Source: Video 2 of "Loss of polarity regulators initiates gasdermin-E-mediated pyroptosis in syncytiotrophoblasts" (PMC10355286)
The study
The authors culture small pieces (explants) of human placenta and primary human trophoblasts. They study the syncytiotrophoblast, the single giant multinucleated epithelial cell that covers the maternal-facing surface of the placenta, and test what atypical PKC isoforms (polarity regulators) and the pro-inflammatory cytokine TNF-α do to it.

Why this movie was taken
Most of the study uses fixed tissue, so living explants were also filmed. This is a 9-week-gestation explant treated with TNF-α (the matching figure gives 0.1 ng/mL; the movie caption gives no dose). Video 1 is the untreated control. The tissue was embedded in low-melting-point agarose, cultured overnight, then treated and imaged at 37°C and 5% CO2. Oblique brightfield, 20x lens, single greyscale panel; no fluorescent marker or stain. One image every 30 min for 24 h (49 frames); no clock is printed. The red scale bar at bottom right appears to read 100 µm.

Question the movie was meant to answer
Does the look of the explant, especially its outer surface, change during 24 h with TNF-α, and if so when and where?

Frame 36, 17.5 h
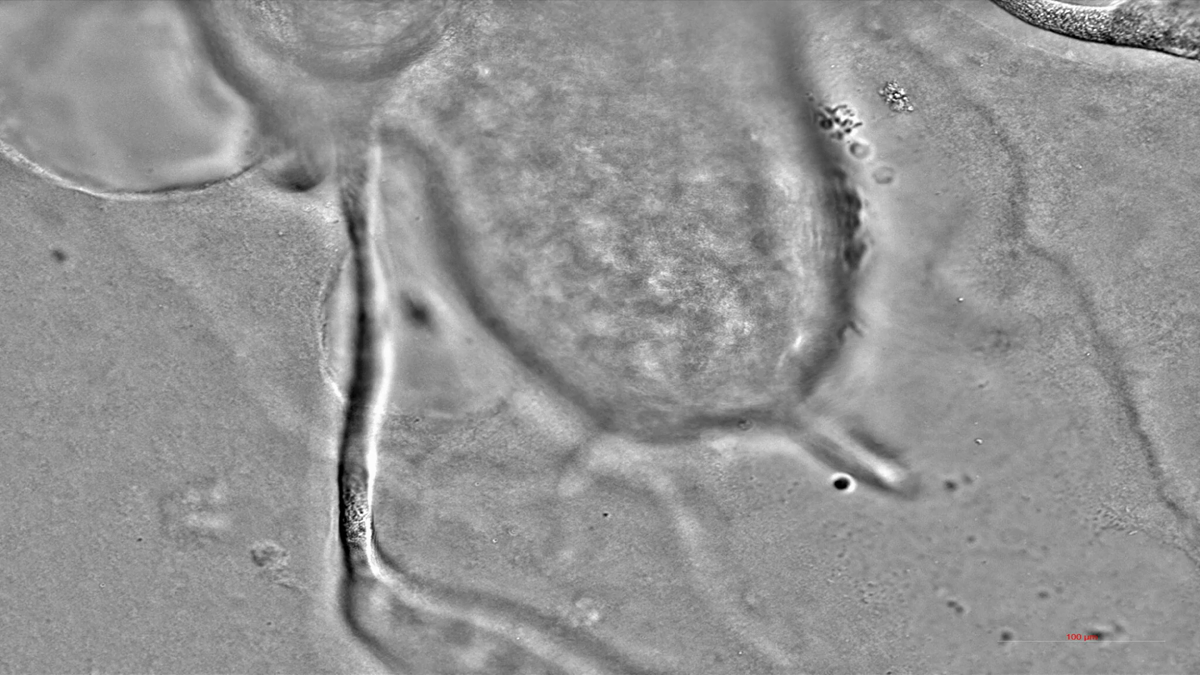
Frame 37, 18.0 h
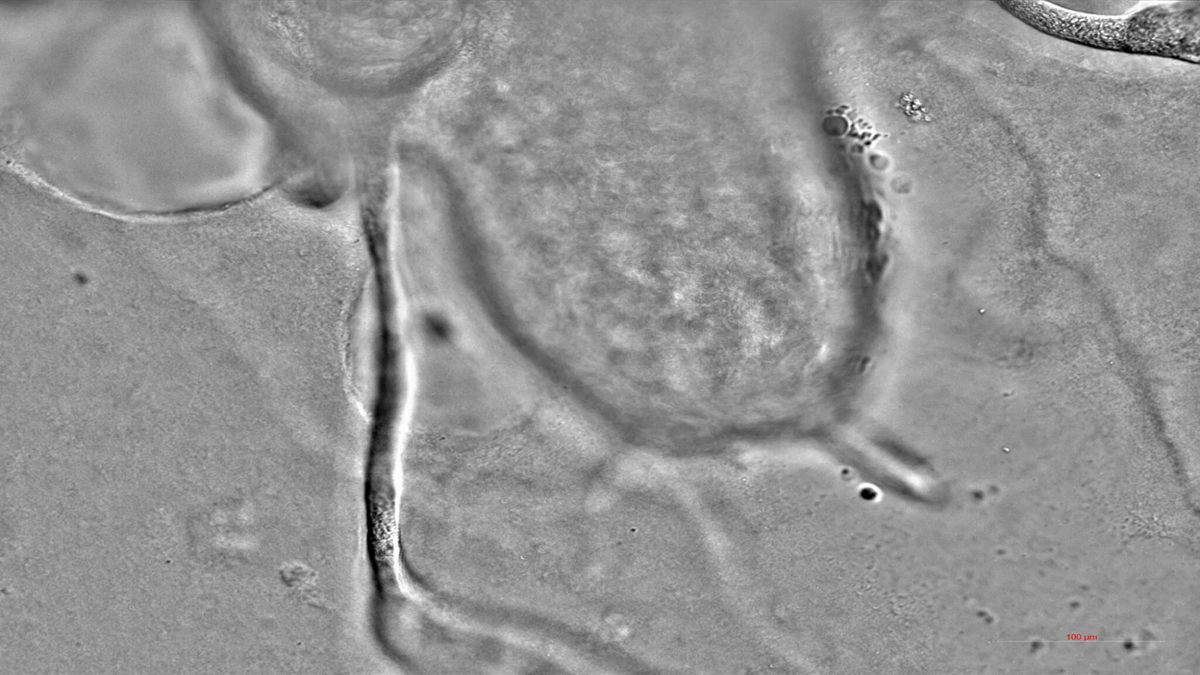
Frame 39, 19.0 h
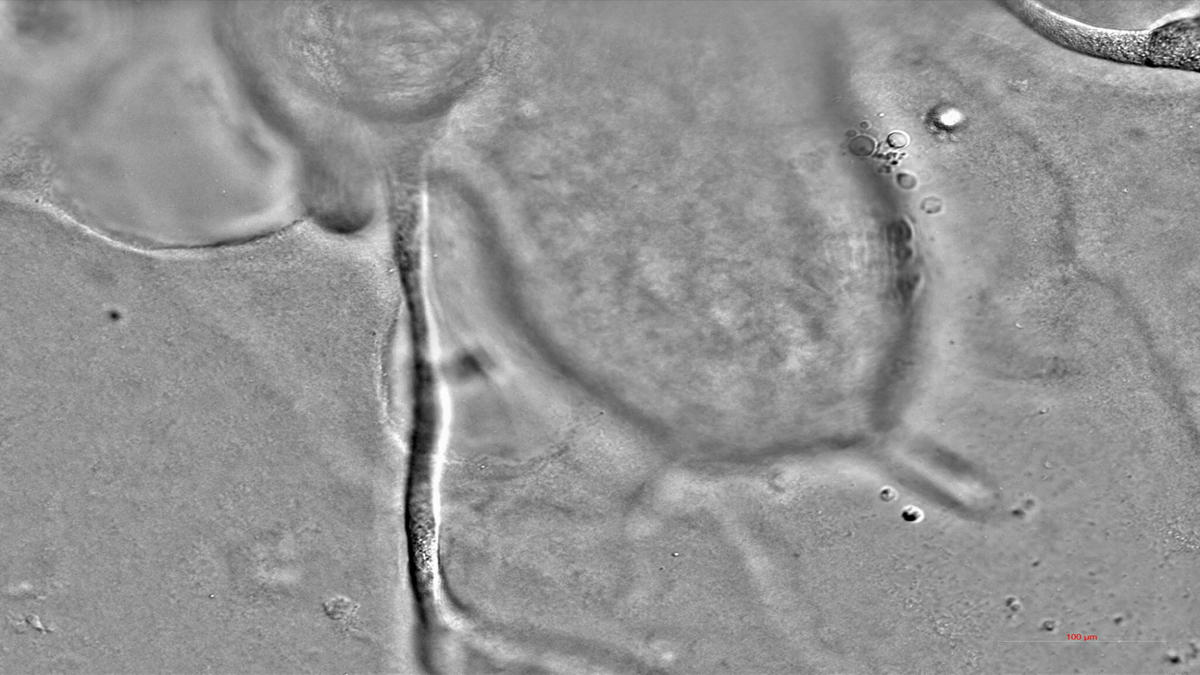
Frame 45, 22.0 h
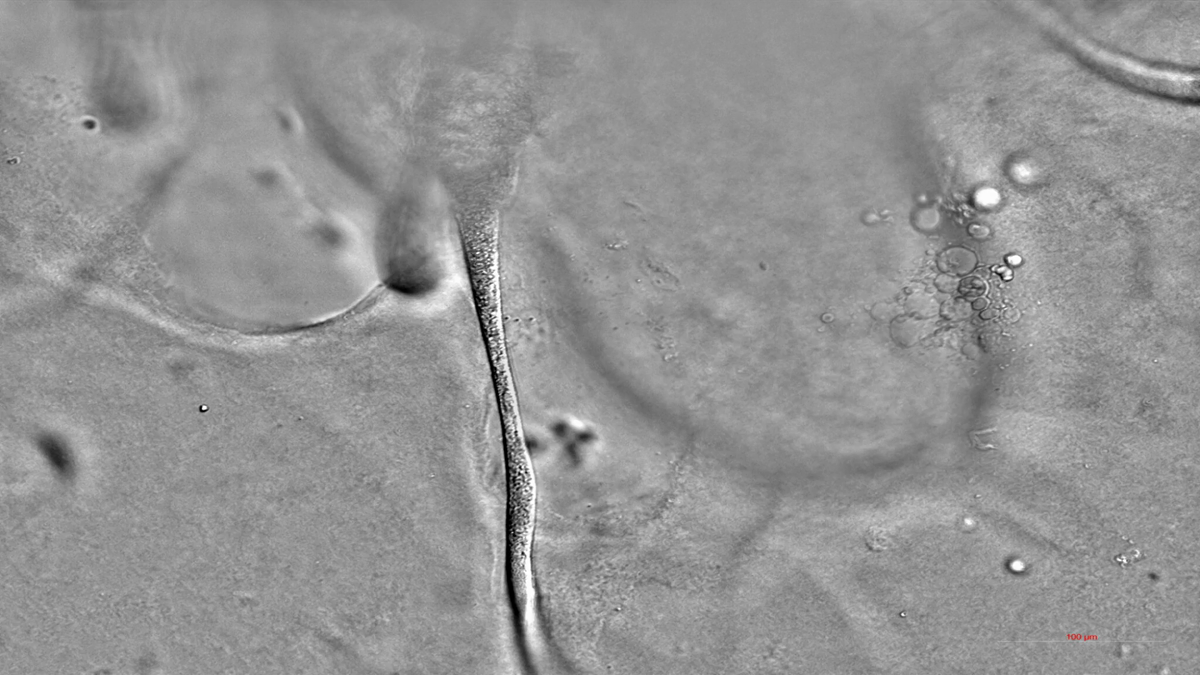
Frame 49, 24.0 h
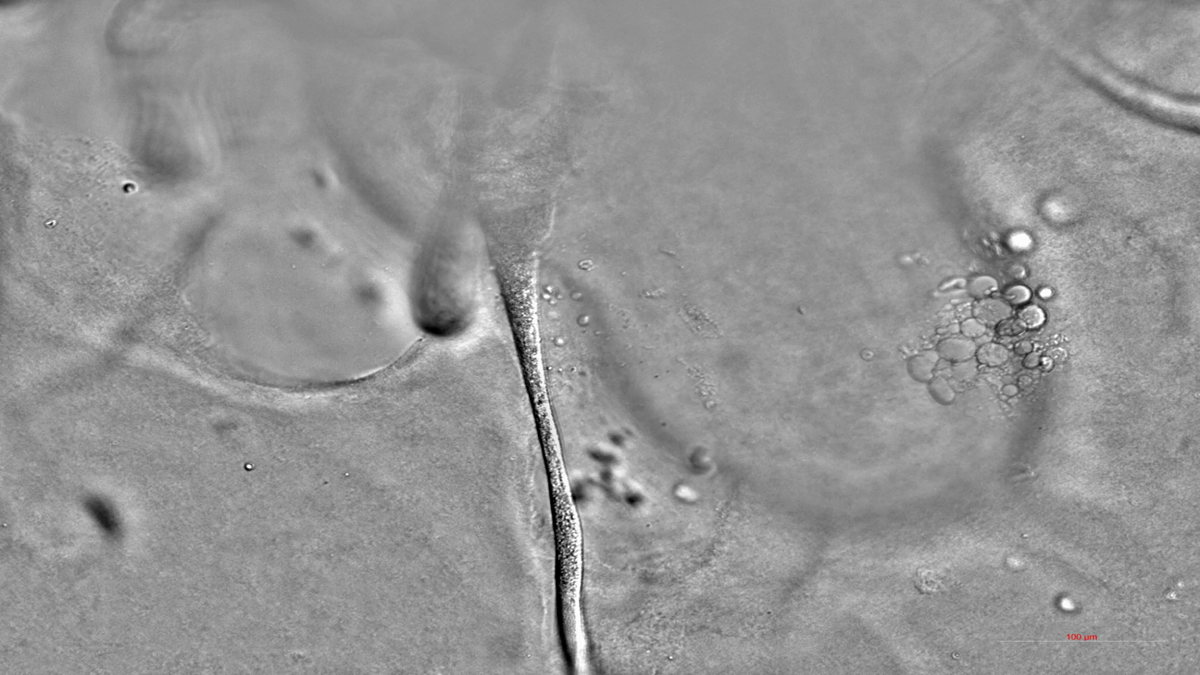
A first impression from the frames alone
Foam-like pavement of similar-sized, clear, thin-walled vesicles builds up at one site. Seen: scattered rounded bodies at 20-20.5 h become a closely packed cobblestone by 23-24 h. Many are similar in size with thin outlines and clear contents, and the rest of the visible villus face has nothing like it. Established: blebs from failing cortical actin usually vary widely in size, while swollen lytic cells are often clear, round and similar in size. Inference: the uniformity suggests discrete swollen cells at least as much as blebs of one syncytium. Two less considered readings are cytotrophoblasts exposed en face or extruded where the syncytium has been lost, and loaded or dying macrophages gathered on a damaged spot. The mobility of at least one vesicle argues against a purely fixed, exposed cell layer. A TNF-α effect is possible but unproven from one explant.

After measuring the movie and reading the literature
Packed round bodies on a placental surface
In the last four hours a packed patch of clear round bodies, 6 to 24 µm across, comes into view on one side of a single TNF-α-treated placental villus; the paper calls the patch membrane blebbing, and this movie cannot decide whether the bodies are blebs or whole cells.

The syncytiotrophoblast is one continuous cell, so round bodies on its surface can be blebs of that cell, its shed pieces, or other cells sitting on it. The first reader saw a foam-like pavement and leaned towards swollen cells.

The test the cell reading most needs came out against it. I had tracked by eye one 25 µm sphere moving into the pile. Checked by image correlation, the jump is not supported: a body that stayed where the sphere had been matches slightly better (0.60 against 0.57), and in the next step a different body does (0.59 against 0.55). None of 12 larger bodies is a verified arrival, 2 of 12 can be followed back in place to 21 h, and the rest are ambiguous or lost. Other deciding tests, a nuclear dye, lineage stains or the z-stacks, cannot be run on this file.

What is seen is a real packed patch in frames 45-49 of one villus. Fine detail there doubles from 19.5 to 24 h while the rest of the face stays flat. But the face loses focus through the movie, and several outlines are faintly present by 19.5-21 h, so growth and focal shift are mixed. The bodies are not one size: 21 outlines span 6.5-24 µm, with fine debris between them. The movie is squashed vertically by about 1.3, which makes spheres oval. A second small cluster lies across the villus. Elongated bodies with a new outline in each of four frames lie beside the pile; these hint at living cells, but their identity from frame to frame is untested.

The control shows no pile by eye, but it is one low-contrast explant, and my automatic search also missed the known pile, so it proves nothing. A TNF-α effect is untested here.

The paper already reports this patch, as membrane blebbing from 12 h, with an arrow in Fig 4L, backed by separate evidence for regional permeability and gasdermin-E-dependent death. The wide size range fits that reading. Cell-scale size and granules leave cells open: macrophages are known at syncytial breaks at this stage, and Hofbauer cells can be round and vacuolated.

I put blebs as the main component at about 45% and cells at about 40%. The finding is essentially the paper's own, with a caution about focus, scale and size. The authors' z-stacks, or a nuclear dye with CD14 and E-cadherin, would decide.

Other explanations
1. Discrete cells (about 40% as main component): macrophages about 20%, cytotrophoblast or stromal cells about 20%. For: about 16-24 µm bodies with granules, changing elongated outlines; macrophages are known at syncytial breaks at 9 weeks and Hofbauer cells are round and vacuolated or spindle-shaped. Against: no unequivocal nucleus, and the travel test failed (0 of 12 verified arrivals).
2. Focus artefact for the build-up. For: face defocus, faint outlines at 19.5-21 h, 2 of 12 bodies traced in place to 21 h. Against: that upper rim has no such cluster at 9.5-11 h in the plane shown. Certainly a contributor; about 20% that it explains nearly all of the build-up after 20 h.
3. Passive drift of debris onto the villus. For: fluid gap and large villus drift. Neither supported nor excluded, since links between frames are not secure.
4. Fixed exposed cytotrophoblast layer seen face-on (about 5%). For: cobblestone look, and 2 of 12 bodies stay in place. Against: overlapping, unequal bodies unlike the close-packed cells of Fig S8B.

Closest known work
PMC10355286 (source, opened by passages): same patch, same movie, read as membrane blebbing. Left as new: only the size range, the vertical squash, the focus caveat and an open question about cells. PMC7579740 (opened by passages): maternal PAMM1a macrophages with lipid droplets at syncytial breaks, including a 9-week sample; fixed or sorted cells, no time-lapse, no TNF-α. PMC8566952 (opened by passages): review of the same. PMC6249321 (opened by passages): Hofbauer cell shapes. PMC8293990 (search opening only): swelling and blebbing in pyroptotic astrocytes, supports blebs. Searches for live imaging of explants or Hofbauer migration gave no direct match.

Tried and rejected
Rejected: my own earlier claim that body A travelled 57 µm into the pile; correlation favours a stationary body and then a different body. Rejected: raw pixel diameters (vertical squash); texture rise as pure accumulation (focus loss); one uniform size class; unique site. Uninformative: texture energy before about 18 h (the villus's own texture dominates); control foam search (missed the known pile); back-tracking of 9 of 12 bodies. One script gave no output and was rerun. Cannot be run: nuclei, membrane, lineage stains, z-stacks, replicate explants.

